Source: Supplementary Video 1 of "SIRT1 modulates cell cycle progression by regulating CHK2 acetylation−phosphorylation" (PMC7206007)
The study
The authors use human cell lines, mouse embryonic fibroblasts and knockout mice to test whether the deacetylase SIRT1 acts on the checkpoint kinase CHK2, and what loss of SIRT1 does to the cell cycle.

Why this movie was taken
It belongs to the live imaging of mitotic progression in control and SIRT1-knockdown cells. According to the methods, the cells are a HEK293 line stably expressing histone H2B fused to GFP, so green marks chromatin. The caption does not say whether this file shows control or knockdown cells; treat the condition as unknown. Single panel, inverted fluorescence microscope, 20x objective, 200 ms exposure, 37 °C. One image every 15 min; the printed clock runs from 13:45:59 (round 15 of 97) to 16:45:59 (round 27), 3 h in all. Many file frames are repeats; about 14 are distinct. No reliable scale bar.

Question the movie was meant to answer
How does the chromatin of these cells change over time, does any cell go through mitosis, and if so, how long does it take and how do the chromosomes behave?

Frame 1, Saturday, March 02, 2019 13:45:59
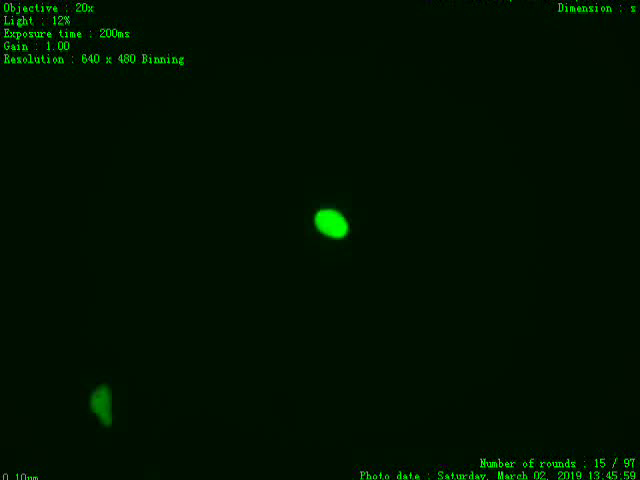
The cells here are HEK293 cells whose histone H2B-GFP is built into nucleosomes, so the signal follows the DNA through the cell cycle while cytoplasm, spindle and membrane stay unseen. In interphase the chromatin fills a nucleus bounded by its envelope. At mitotic entry, CDK1-cyclin B drives condensation and envelope breakdown, the spindle aligns the chromosomes on a plate, and the spindle checkpoint holds back anaphase until kinetochores are attached. In human lines this usually takes around an hour. The file shows only every second round, 30 min apart, so a given stage would be caught once or twice or missed altogether. CHK2 is best known for restraining the cycle after DNA damage, and has also been linked to spindle assembly and chromosome segregation (PMC3668180). The study asks whether SIRT1 acts on CHK2 and so affects this progression; whether this cell has SIRT1 is unknown.

The central cell is most likely in interphase: its chromatin fills one smooth, compact oval, as expected inside an intact envelope, with no plate or separated masses. It could be in G2 or early prophase, since near-saturated signal would hide fine condensation. A second, dimmer nucleus is wedge-shaped but also undivided, probably interphase with less H2B-GFP or lying out of focus.

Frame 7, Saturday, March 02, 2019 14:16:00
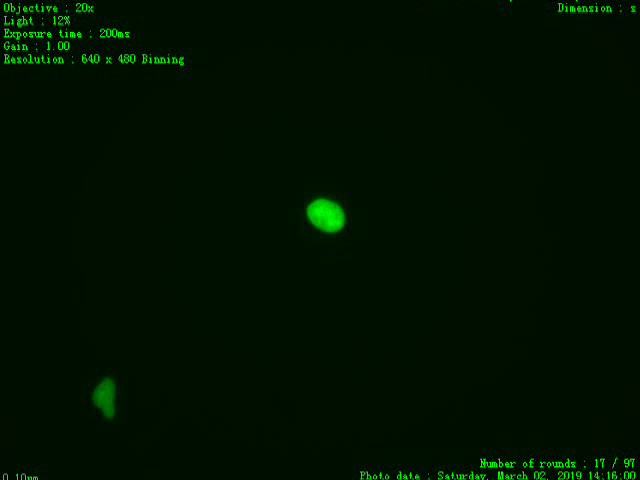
The central cell remains undivided, but its chromatin now occupies a broader, rounder nucleus: the projected area has grown by roughly a quarter in 30 min, and the H2B-GFP is less intense per area. The same histone spread over a larger outline would do this, so neither DNA loss nor new synthesis is needed. The nucleus is probably swelling or flattening. In other cultured cells, nuclei swell and unfold in prophase (PMC13434721), so late G2 or prophase is possible, but flattening of the cell or a focus change could look similar.

With less saturation, brighter patches appear within the nucleus. They may be early condensation, or ordinary dense chromatin around nucleoli that was hidden before. The smooth rim suggests an intact envelope, and no plate has formed, so mitotic entry is not established.

The dimmer neighbour also stays undivided, with a slightly deeper notch in its outline. Both nuclei shifted partly together, so stage drift may explain much of the movement.

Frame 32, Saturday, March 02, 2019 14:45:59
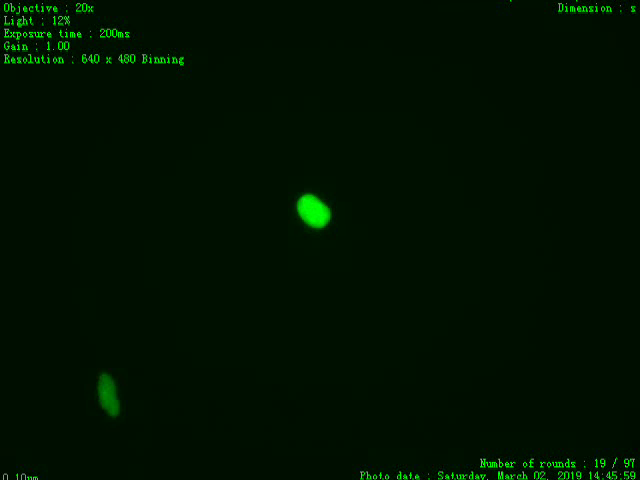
The central cell has still not visibly entered mitosis. Its nucleus has drawn in again, losing roughly an eighth of its projected area in 30 min, about half of what it had gained, and its H2B-GFP is brighter and more even. The same histone packed under a smaller outline would give this, probably because the nucleus became thicker as the cell rounded or its cytoskeleton pulled differently, though a focus change could contribute. Prophase condensation is possible, but the smooth oval rim shows no separate chromosomes or plate, and near-saturation again hides texture. Because the earlier broadening partly reversed, it now looks more like reversible shape change than steady premitotic swelling.

The neighbouring nucleus loses its notch and becomes a slim, tilted oval, still a single mass. Interphase nuclei commonly deform this way as cells crawl and change shape. The two nuclei shifted in different directions along one axis, so stage drift alone cannot explain this interval's movement; cell motion or nuclear turning probably contributes.

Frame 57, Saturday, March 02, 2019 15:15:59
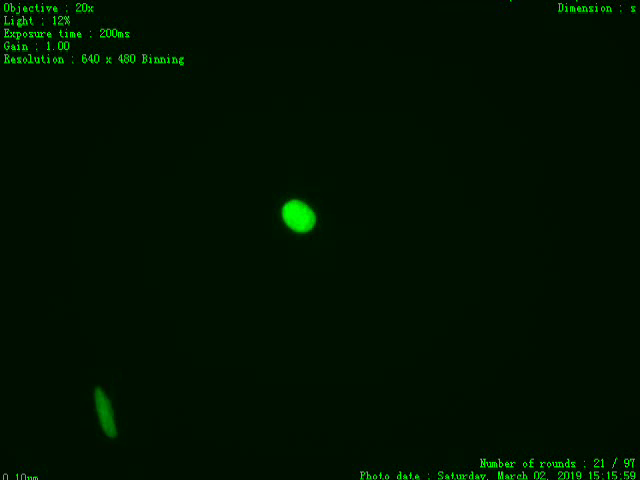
The central cell still holds its chromatin in one undivided nucleus 90 min into the record, so it has not visibly entered mitosis. Its outline relaxes to a slightly rounder oval with little change in area and faint mottling, consistent with interphase chromatin inside an intact envelope. Prophase in human cells usually gives way to envelope breakdown within tens of minutes, so the early prophase I allowed at the start now looks unlikely. G2 remains possible, but H2B alone cannot distinguish it from G1 or S, or show a checkpoint arrest.

The neighbouring nucleus stretches into a longer, narrower spindle with tapered ends. An edge-on metaphase plate could also look slim, but it should be shorter and brighter than this dim, extended mass. More likely, the cell is elongating and its actin and microtubules are squeezing an interphase nucleus. The two nuclei move in different directions, which supports independent cell or nuclear movement beyond any stage drift.

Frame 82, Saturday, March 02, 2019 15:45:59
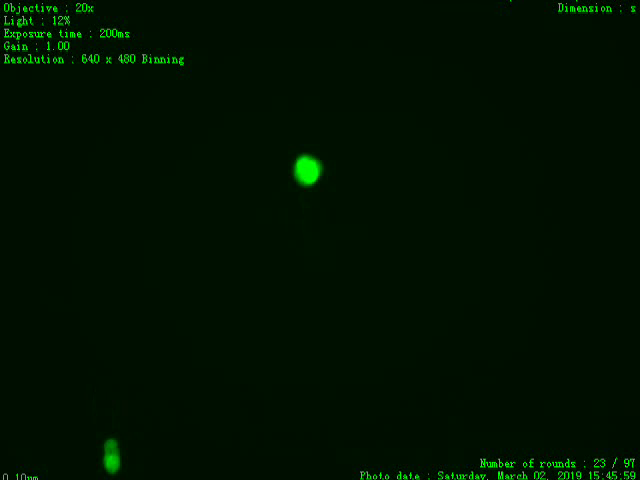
The central cell has abruptly packed its chromatin into a smaller mass, the first change here that could mark mitotic entry. Its H2B-GFP area falls by roughly a quarter to a third in 30 min, the mottling is lost in near-saturated signal, and the sharp oval rim gives way to a bright core with a blurred edge. In dividing human cells, CDK1-driven condensation and rounding lift the chromatin off the substrate, so prophase or prometaphase would fit, and the cell may have been in G2 before. No chromosome arms or plate are resolved, so rounding alone, defocus or early pyknosis could look similar.

The neighbouring nucleus shortens from a spindle into a compact, two-lobed body, one lobe brighter. The lobes touch and differ in brightness, unlike the matched, separating sets of anaphase, so a folded or constricted interphase nucleus is likelier; early fragmentation cannot be excluded. The two nuclei move apart in opposite directions, so stage drift alone cannot explain it; the cells probably moved.

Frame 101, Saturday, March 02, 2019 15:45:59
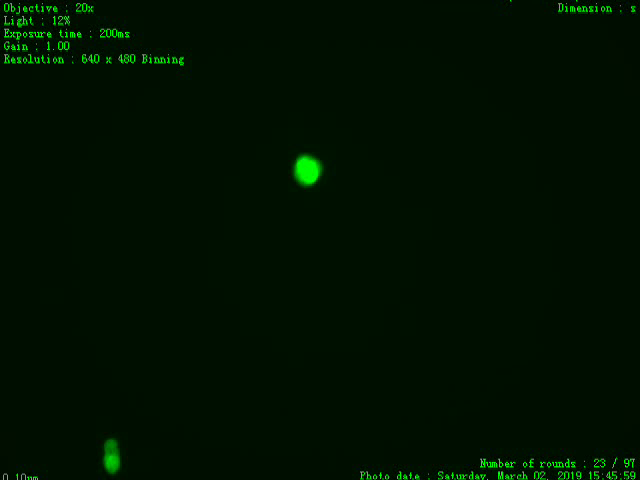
Neither cell has moved on biologically: this is the same exposure shown again, with the clock still at 15:45:59 in round 23, so no time has passed for the chromatin to change. The central cell's compact H2B-GFP mass and its neighbour's two touching, unequal lobes are identical to before. The lack of change therefore cannot be read as a mitotic delay or checkpoint arrest, and it neither supports nor weakens prophase or prometaphase in the central cell.

With fresh images coming only every 30 min, a plate stage could be skipped between them. If the central cell has entered mitosis, its chromatin should probably next be a narrow plate or already two matched sets. A nucleus that only rounded up or left focus should broaden again, as this one did earlier, whereas a dying one would probably stay shrunken or break into unequal fragments.

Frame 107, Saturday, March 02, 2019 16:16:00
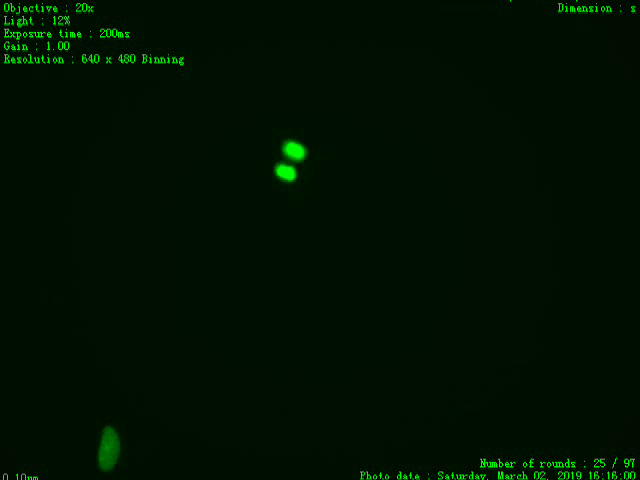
The central cell has divided its chromosomes: its single chromatin mass is now two compact, similar-sized bars, lying parallel with their long faces toward each other across a narrow gap. This geometry fits sister sets pulled apart by a spindle, in late anaphase or early telophase, and makes pyknosis or simple rounding very unlikely. The compaction at 15:45:59 was therefore probably prometaphase, or a metaphase plate seen tilted or face-on. In human cells, once the spindle checkpoint is satisfied, APC/C-CDC20 triggers securin and cyclin B destruction, and separase cuts the cohesin holding sisters together.

Separation began within these 30 min, at most an hour after the last clearly interphase-like view at 15:15:59, so there is no sign of a long mitotic arrest. No bridge or lagging chromosome is resolved, although blur could hide a small one. Cytokinesis cannot be seen without a membrane marker.

The neighbour's two lobes have reopened into one smooth, dimmer oval, which favours reversible folding of an interphase nucleus over fragmentation.

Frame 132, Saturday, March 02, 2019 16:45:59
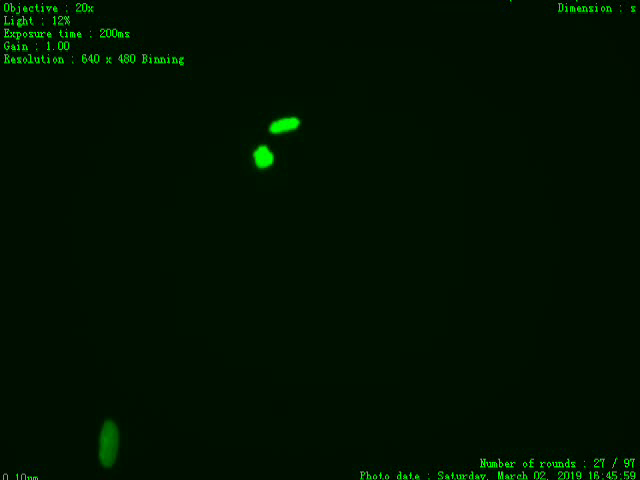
The divided cell's two chromatin sets have moved further apart and are probably rebuilding daughter nuclei, in telophase or earliest G1. The distance between their centres grows by roughly two-thirds, to about the length of the mother nucleus, and they lose their parallel alignment: one is now a longer rod, the other a rounded, lobed mass. Daughter cells turning and respreading independently would do this, and one set may simply be seen edge-on and the other more face-on. Despite their shapes the two carry nearly equal H2B-GFP, as expected of an even share of the DNA, though clipped signal blunts that comparison. Both remain compact and near-saturated, so substantial decondensation is not yet evident. In human cells, falling CDK1 activity and phosphatases let membrane and lamins reassemble around the chromosomes; neither is labelled here.

No bridge or detached fragment is resolved, and the signal between the sets falls to near background. The lobes could reflect normal reassembly, although small segregation errors cannot be excluded. The cell went from an interphase-like nucleus to separated sets within an hour, but one cell of unknown SIRT1 status cannot reveal SIRT1's effect.

The neighbour narrows slightly but stays undivided, probably in interphase throughout.

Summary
HEK293 cells package their DNA with H2B-GFP, so the label follows chromatin through the cycle but not the spindle, envelope or membrane. From 13:45:59 to 15:15:59 the central cell kept one smooth, undivided nucleus, in interphase and, judging by the division that followed, probably in G2 by the end. Its projected area grew by about a quarter by 14:16:00 and lost about half of that gain by 14:45:59. By 15:45:59 its chromatin had packed into a smaller, brighter mass, probably prometaphase or a tilted metaphase plate. By 16:16:00 it had become two parallel, similar-sized sets, as expected in late anaphase or early telophase. In human cells, spindle attachment satisfies the checkpoint, then APC/C-CDC20 lets separase cut cohesin, freeing the sisters; that machinery is inferred here, not seen. By 16:45:59 the sets were about two-thirds further apart and differently oriented, yet still compact, probably in telophase or earliest G1. The dimmer neighbour stretched, folded into two lobes at 15:45:59 and reopened without dividing, consistent with an interphase nucleus being deformed as its cell moved.

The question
The movie answers this partly. It holds only seven different images, 30 min apart. One cell clearly divides its chromosomes: the images at 15:15:59, 15:45:59, 16:16:00 and 16:45:59 show one nucleus, a compact mass, two sets, then wider separation. Passage from an interphase-like nucleus to separated sets took at most about an hour. If the 15:45:59 mass was already mitotic, separation followed within 30 min, so no long arrest is evident. By contrast, a cell in the paper's second movie, filmed the same day and also of unstated condition, already had condensed, notched chromatin two hours before its sets separated. Envelope breakdown, alignment, cytokinesis and full decondensation were not resolved here, so total mitotic length is unknown. No bridge or laggard is visible, but small ones could be missed. One cell of unknown condition cannot show SIRT1's effect.

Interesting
1. The daughter chromatin sets stay compact at 16:45:59, at least 30 min after separation. Control HeLa cells spend about 25 min in telophase (PMC11897408), and the daughters in the second movie had broadened and dimmed one image after separating. Decondensation could be somewhat slow here, or this may be normal timing hidden by near-saturated signal. Low confidence. Lower exposure, 2 min sampling and a lamin or import reporter in many cells would test it.

2. The sister sets no longer match in shape: one is a rod, the other rounded and lobed. Their total H2B-GFP is nearly equal, which argues against grossly uneven segregation, though clipping could hide a small imbalance. Different viewing angles as the daughters turn are likeliest; a misshapen nucleus is possible. Low confidence that it is a defect. Unsaturated confocal stacks and centromere probes would separate these.

3. The neighbour's nucleus folds into two unequal lobes and recovers within 30 min. Its total H2B-GFP hardly changes, so the same chromatin was repacked rather than lost. I am fairly confident the change is reversible, but less sure of its cause: cytoskeletal squeezing, a soft lamina or a change in tilt. Z-stacks with lamin and actin markers, then mild actin or myosin inhibition, would test this.

